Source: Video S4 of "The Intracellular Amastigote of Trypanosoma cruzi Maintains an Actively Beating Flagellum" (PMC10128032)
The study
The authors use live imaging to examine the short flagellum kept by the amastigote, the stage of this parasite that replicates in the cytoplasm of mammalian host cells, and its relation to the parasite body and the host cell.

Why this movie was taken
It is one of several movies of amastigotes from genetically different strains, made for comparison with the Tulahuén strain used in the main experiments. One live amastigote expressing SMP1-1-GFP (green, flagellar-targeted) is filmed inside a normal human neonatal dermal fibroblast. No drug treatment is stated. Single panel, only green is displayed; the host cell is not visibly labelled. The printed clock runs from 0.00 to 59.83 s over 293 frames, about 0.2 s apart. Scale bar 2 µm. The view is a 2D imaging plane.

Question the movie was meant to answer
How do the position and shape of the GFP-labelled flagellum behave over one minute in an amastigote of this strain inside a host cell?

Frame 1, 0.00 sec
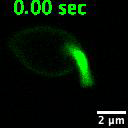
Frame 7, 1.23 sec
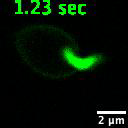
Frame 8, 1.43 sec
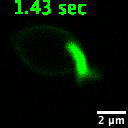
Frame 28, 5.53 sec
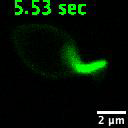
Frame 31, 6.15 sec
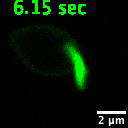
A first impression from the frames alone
The short amastigote flagellum reverses bend vigorously and irregularly for the whole minute. Seen: the flagellum changes from the original hook (frame 1) to the opposite bend (frame 7) and most of the way back by frame 8, and both postures recur to the end (frames 151, 170, 184, 251, 276, 293). Established: amastigote flagella were long treated as largely immotile. Inference: the sharp, local reversals fit an active axoneme better than drift or push from host cytoplasm. The study set out to examine this behaviour, so it may be its headline result and not a new discovery here. The lack of steady rhythm sets it apart from the regular beat of swimming stages.

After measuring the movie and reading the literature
Chagas parasite's stubby tail beats inside cells
Inside a human cell, the short tail of one Chagas parasite flicks back and forth irregularly for a minute, which is the source paper's main result; in this one cell the body also tilts the opposite way with nearly every large flick, which the paper does not describe.

No control movie with blocked respiration or missing dynein is supplied, so what drives the motion in this particular cell cannot be tested here. What can be seen is clear. In this one amastigote, the short flagellum bends +29° in frame 1, -47° in frame 7 and +26° in frame 8, and both postures recur to the end. The bend changes sign 64 times in 60 s, evenly through the minute and without losing amplitude. A second measure gives 85 tip reversals over 20°, or 0.71 cycles per second. Dwell times are irregular (CV 0.97) and no spectral peak exceeds filtered noise (p = 0.22). The 0.2 s frame interval misses strokes, since several frames hold two tip positions, so some irregularity may come from sampling.

Other movies agree only in part. Large reversals were counted in S3 (43) and S6 (87). S1 changes posture but is too slow to time. S2 gives weak evidence at its arrowed flagella. S5 has no reversal over 20°, though its flagellum changes shape. Vigorous beating is therefore not shown in every cell.

I first wrote that the body stays still. A better test shows the opposite. The body turns clockwise in 42 of 43 large strokes one way and anticlockwise in 41 of 45 strokes back, against the direction of the tip, and it does so in all three thirds of the movie and when only the far end of the body is used. That fits a cell pushing on itself better than a current carrying both parts, which is an inference. The amount, several degrees, is poorly calibrated, and rolling or squeezing of the body is not excluded. S5 shows the link in one half of two and S3 in neither.

Active bending by the axoneme remains the best explanation. The paper supports it in Tulahuén cells, with dynein arms, beating after release from host cells, and near arrest by a respiration inhibitor that washes out.

The listed finding is the source paper's headline: title, abstract, Fig. 2, Fig. S2 and the text on Videos S3 to S5. Its irregularity is reported too. The paper treats whole-cell movement as diffusional, and a commentary says flagellum-powered cell movement had not been reported. The only remainder is body rocking in one cell, ordinary as physics and worth a proper test. The first reader was right on both counts, and right to suspect that the result was already the paper's own.

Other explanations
1. Passive pushing by host contents: about 2%. Host unlabelled here, so not directly testable in S4. Against: counter-rotating body; isolated cells beat.
2. Rigid hook rolling in and out of the plane, as the sole cause: about 3%; as a contributor, likely. For: base or tip often dims; the authors saw three-dimensional rotation. A roll or squeeze of the body could also mimic part of the fitted in-plane rotation. Against: straight, S-shaped and reversed in-focus postures (frames 16, 273, 276).
3. Irregularity created by coarse sampling of a faster regular beat: about 10%. For: double positions within frames; S6 sampled half as often drops from 1.24 to 0.76-0.94 reversals/s. S5, sampled at 0.075 s, has a smooth trace with a peak at 0.64-0.68 Hz holding 13% of power, not tested against noise. Against: S6 at 0.12 s is still irregular (CV 1.04), and so are the paper's 30 ms traces.
4. Splicing, repeats or drift: rejected.

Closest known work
PMC10128032 (opened): the same beating result; differs in treating whole-cell movement as diffusional and not relating it to the stroke.
PMC10470501 (opened, commentary): restates quasiperiodic beating; says the flagellum 'could, in theory, power cell movement', 'although that has not been reported yet', citing rotation force on the body in Chlamydomonas with flagella over 2 µm. Nearest to the body-rotation remainder.
PMC7595685 (passages opened): free Leishmania cells rotated by an asymmetric flagellar beat; different stage, long flagellum, swimming.
PMC10286712 (passages opened): 'low-frequency aperiodic beating', citing the source.
PMC12233823 and PMC6615630 (abstracts in search only): Leishmania amastigote flagella non-motile.
Left as new: only the body counter-rotation in one intracellular amastigote.

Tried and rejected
My own 'body is still' claim: withdrawn. Centroid-PC1 measure over all movies: dropped, it gave only 20 switches where reversals are plain, and its autocorrelation (0.77 at one frame) disagrees with the bend measure. Body centroid control returned NaN. Regular rhythm near 1 Hz: not above noise. First rotation calibration in a check was about the wrong centre and was redone in a check. Single-edge body measures were mixed: the lower anterior edge followed the bend (r = -0.43, both halves), most posterior-edge measures did not. Strain difference in vigour: one cell per strain, uncertain labels, unequal sampling, so not claimed. Searches in checks found no report of amastigote beating independent of the source and papers citing it.

